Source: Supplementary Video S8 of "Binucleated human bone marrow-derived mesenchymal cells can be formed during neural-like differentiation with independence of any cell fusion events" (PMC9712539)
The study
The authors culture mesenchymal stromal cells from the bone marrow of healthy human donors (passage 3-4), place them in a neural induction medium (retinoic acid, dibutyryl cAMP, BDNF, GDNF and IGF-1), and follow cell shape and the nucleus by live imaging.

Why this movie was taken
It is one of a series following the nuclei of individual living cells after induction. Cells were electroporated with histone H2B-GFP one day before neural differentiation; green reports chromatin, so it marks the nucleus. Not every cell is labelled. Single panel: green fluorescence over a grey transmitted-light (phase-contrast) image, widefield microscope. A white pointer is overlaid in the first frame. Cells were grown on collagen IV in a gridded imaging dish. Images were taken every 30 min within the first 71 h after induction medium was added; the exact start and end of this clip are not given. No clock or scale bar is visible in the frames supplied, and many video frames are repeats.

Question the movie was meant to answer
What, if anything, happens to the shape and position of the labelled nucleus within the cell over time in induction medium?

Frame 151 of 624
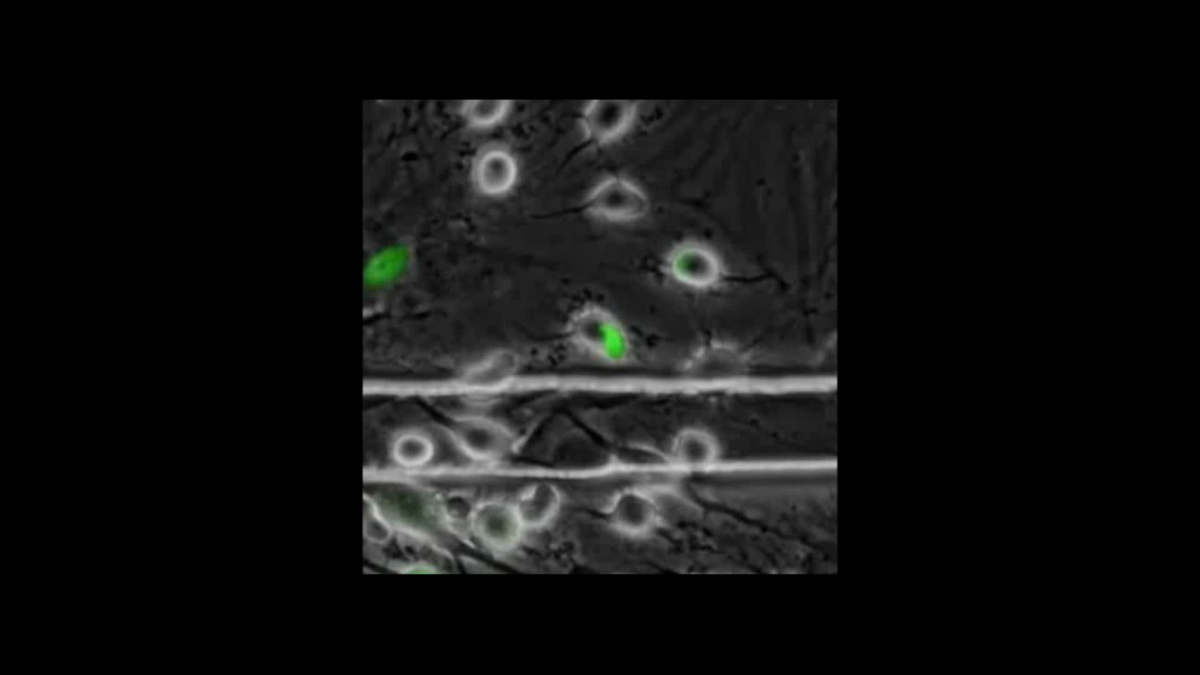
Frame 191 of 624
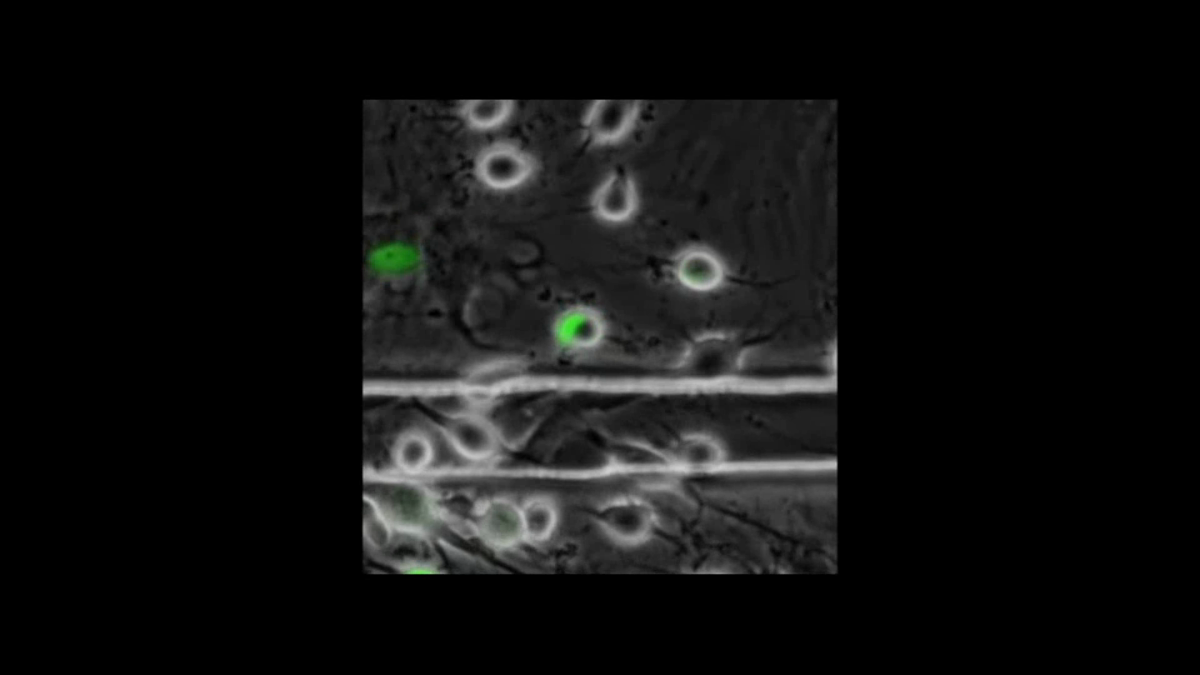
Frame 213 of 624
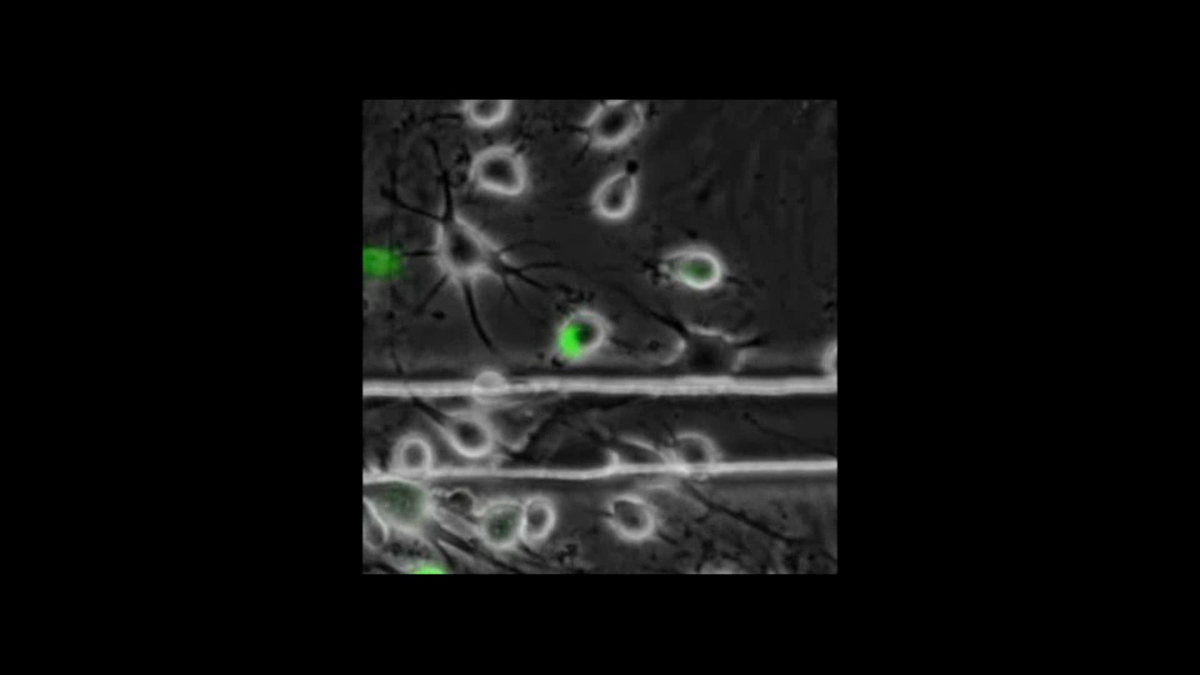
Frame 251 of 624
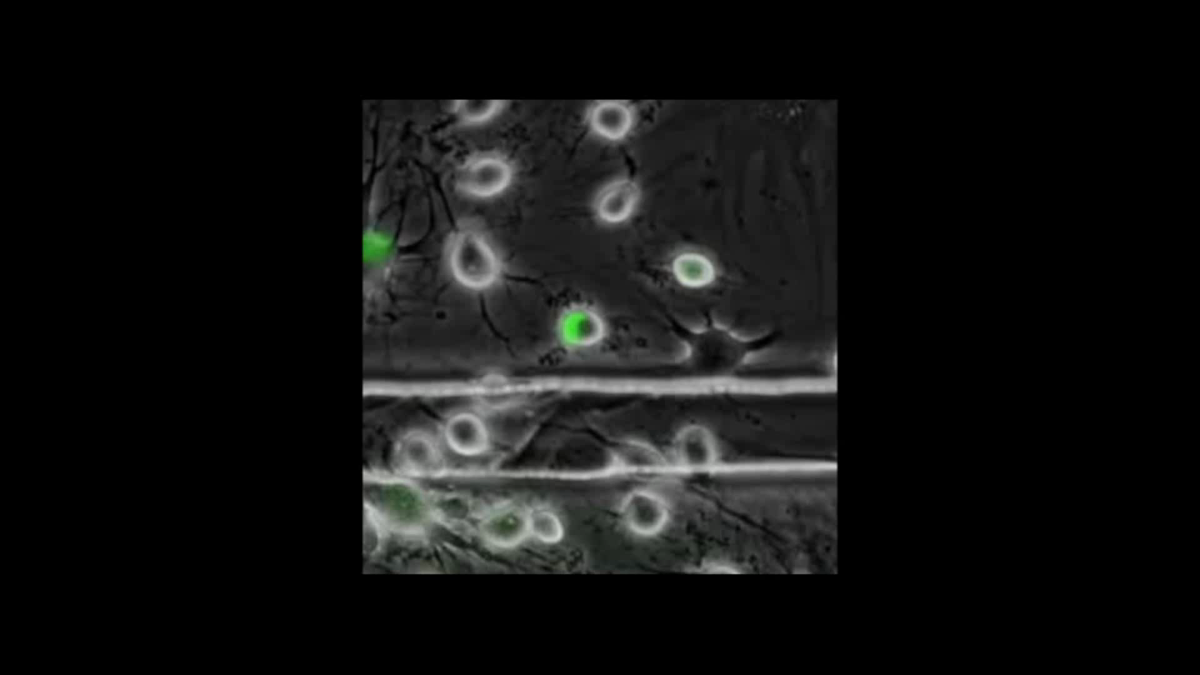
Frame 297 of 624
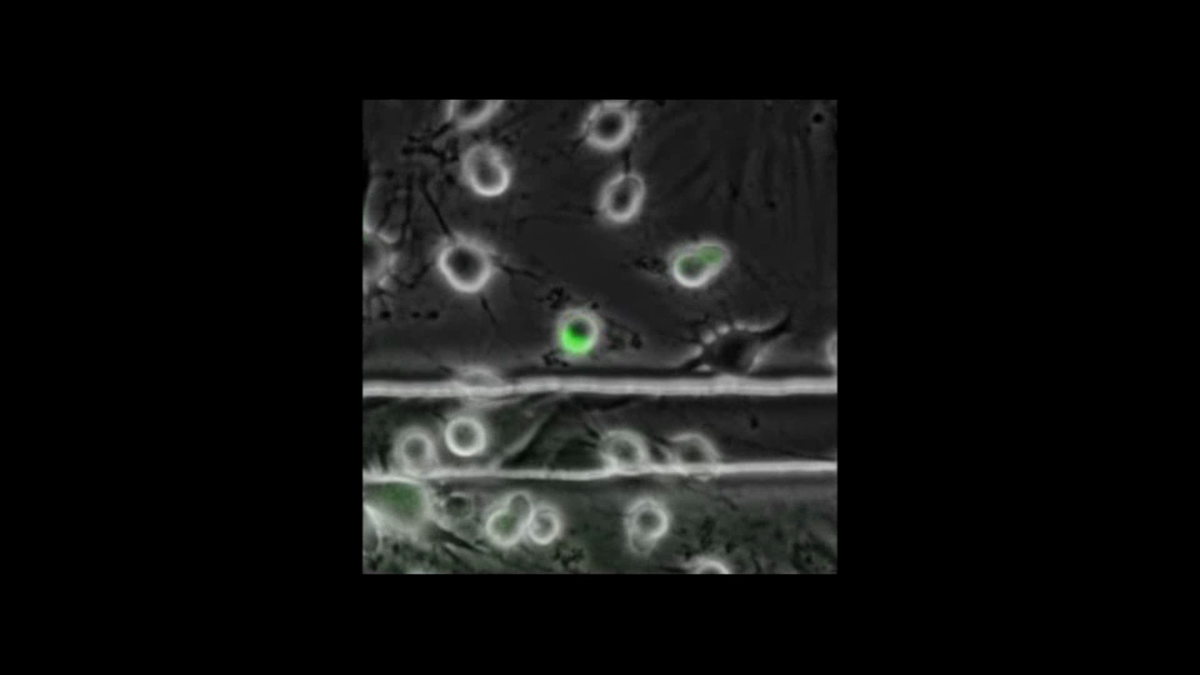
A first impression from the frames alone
Neuron-like arms appear as rounded openings form in a flat cell sheet, resembling cellular dewetting. Frames show: around 191-195 smooth ring-like and arc-like contours appear in a very flat sheet. By 212 only dark strands radiating from a compact body remain. A second sheet shows loops and strands at about 230-265. The notes call these scalloped notches, but some contours look like closed, round windows. Established: raised cAMP or lowered RhoA activity opens tunnels through thin endothelial cells, described physically as dewetting. Inference: dibutyryl cAMP may lower tension so that thin cytoplasm opens holes, and the strands between holes become the 'neurites'. That would be a specific physical origin for branches and loops, distinct from outgrowth and from simple edge retraction.

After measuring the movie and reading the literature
Flat stem cell opens windows, leaving branched arms
In one clearly seen human bone-marrow cell, rounded windows appeared in its thin edge and within about 1.5 hours it became a small body with branched arms, which look like strips of cytoplasm left behind and not new outgrowths.

The cause proposed by the first reader, dibutyryl cAMP acting through dewetting, could not be tested: no control medium, no membrane label, 30-min images, no hole-growth curve. What follows concerns the shape change only.

Flat bone-marrow stromal cells in this medium round up, and some look like neurons with branching arms. Critics say such arms are left by shrinking cytoplasm; the authors say they grow out.

In S8 an unlabelled, very flat cell is almost invisible until frame 179. At 187 a bright disc and a rounded bay appear in its sheet. At 193 the disc has a dark rim, diffuse on one side; at 201 it is a window enclosed by strands; at 209 its far side is gone and branched arms remain around a compact body, about 1.5 h in all. The rim covers 0-24% of the circle before, 81-96% at 187-201 and 6% at 217. Against this, the score is not specific when run blindly, and the window interior at 201 is no brighter than the earlier sheet, so bare substrate is not proven. The second sheet is cut by the border and unresolved.

One S5 cell does the same twice and once in reverse, as arms and rounded windows merge into a smooth sheet. That makes three collapse events in two cells; a nearly enclosed window followed into arms is clear in one of the three. In S15 one flat cell carries windows that come and go for hours without arms, so windows are not sufficient. S3 and S14, one field, show mainly open scallops, and some early S5 cells form arms without visible windows. I made no census.

The best reading, about 75% for these three events, is retraction of a pinned thin sheet leaving strips as arms. Whether any opening is a true through-hole is about even; notches in projection, vacuoles or blisters remain possible. Outgrowth in other cells is not addressed.

The paper pictures such windows in Fig. 3 at +52.5 to +57.5 h but labels them as lineage switching; the text I read speaks of active neurite extension. Fig. S5 could not be opened.

The nearest known process that I opened is tunnel opening in endothelial cells, modelled as cellular dewetting (PMC5490010). What is left as new is small: the sequence of rounded openings then arms in stromal cells. A decisive test is membrane-labelled cells imaged every 10-30 s with and without dibutyryl cAMP.

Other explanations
1. Edge notches only: concave arcs retracting between fixed adhesions, strands crossing in projection to look closed. For: most openings in S3/S14, the lower S8 bay and most of S5. Against: the rim of the upper S8 opening and S15 interior discs. About 40% as the sole explanation.
2. Phase-lucent vacuoles, large endocytic vesicles or fluid blisters under the cell. For: S15 discs cluster like foam (801-873). Against in S8: the window becomes polygonal, holds fine strands and opens into arms. About 10% for S8, 40% for S15.
3. Overlapping processes of two neighbours forming apparent loops. For: the labelled neighbour is adjacent. Against: strands converge on one body at 209-217. About 10% for the first cell; open for the second sheet.
4. Active neurite extension (the authors' general account). Against: arms occupy area the sheet covered one or two images earlier. No tip tracking was done. About 10% for these events; not excluded, and not tested, in other cells.
5. Compression or display artefact. Against: several independent images, stable registration, repeats in S5. Under 3%.
6. cAMP-driven dewetting specifically: untestable here; about 15%.

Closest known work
Nearest opened: PMC5490010 (passages): tunnels through endothelial cells after toxin-caused actomyosin relaxation, modelled as cellular dewetting, with an actin cable round the hole; it cites Maddugoda 2011 (not opened) for cAMP-signalling tunnels that reseal. Same: round openings in very thin cytoplasm. Differs: endothelium, toxins, resolved through-holes, no branched arms in the passages read. LEFT AS NEW: only the phase-contrast sequence of rounded openings then arms in stromal cells (3 events, 2 cells); through-holes are not proven.
PMC10959525 (passages): thinner, more spread endothelial cells open more tunnels. Different cell and trigger.
PMC8187441 (passages): same group; cells adopt 'highly irregular forms', round up, then extend neurites; discusses the retraction criticism; no holes in passages returned.
PMC10848534 (passages): same group; nuclei of rounded cells; no holes in passages returned.
PMC3510439 (abstract only): cAMP/PKA or RhoA inhibition gives a rapid neuroendocrine-like phenotype in LNCaP cells.
The retraction origin of MSC 'neurites' is an older criticism, cited in the source as refs 24 and 26-28 (not opened), so it is not new.

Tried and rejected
Blind grid search with the rim score: not specific, 1.0 even before the windows. Fixed-patch brightness: no clean step at the lower bay, and the upper window returns to sheet level at 201, so brightness cannot prove bare substrate. S1 for prevalence: too low magnification; one crescent unclassified. S3 and S14 as independent repeats: evidently the same field. No census of collapsing cells with and without windows was made. Searches for holes in retracting non-endothelial cells and for arm formation gave no matching report; title and abstract only, so weak evidence of absence.

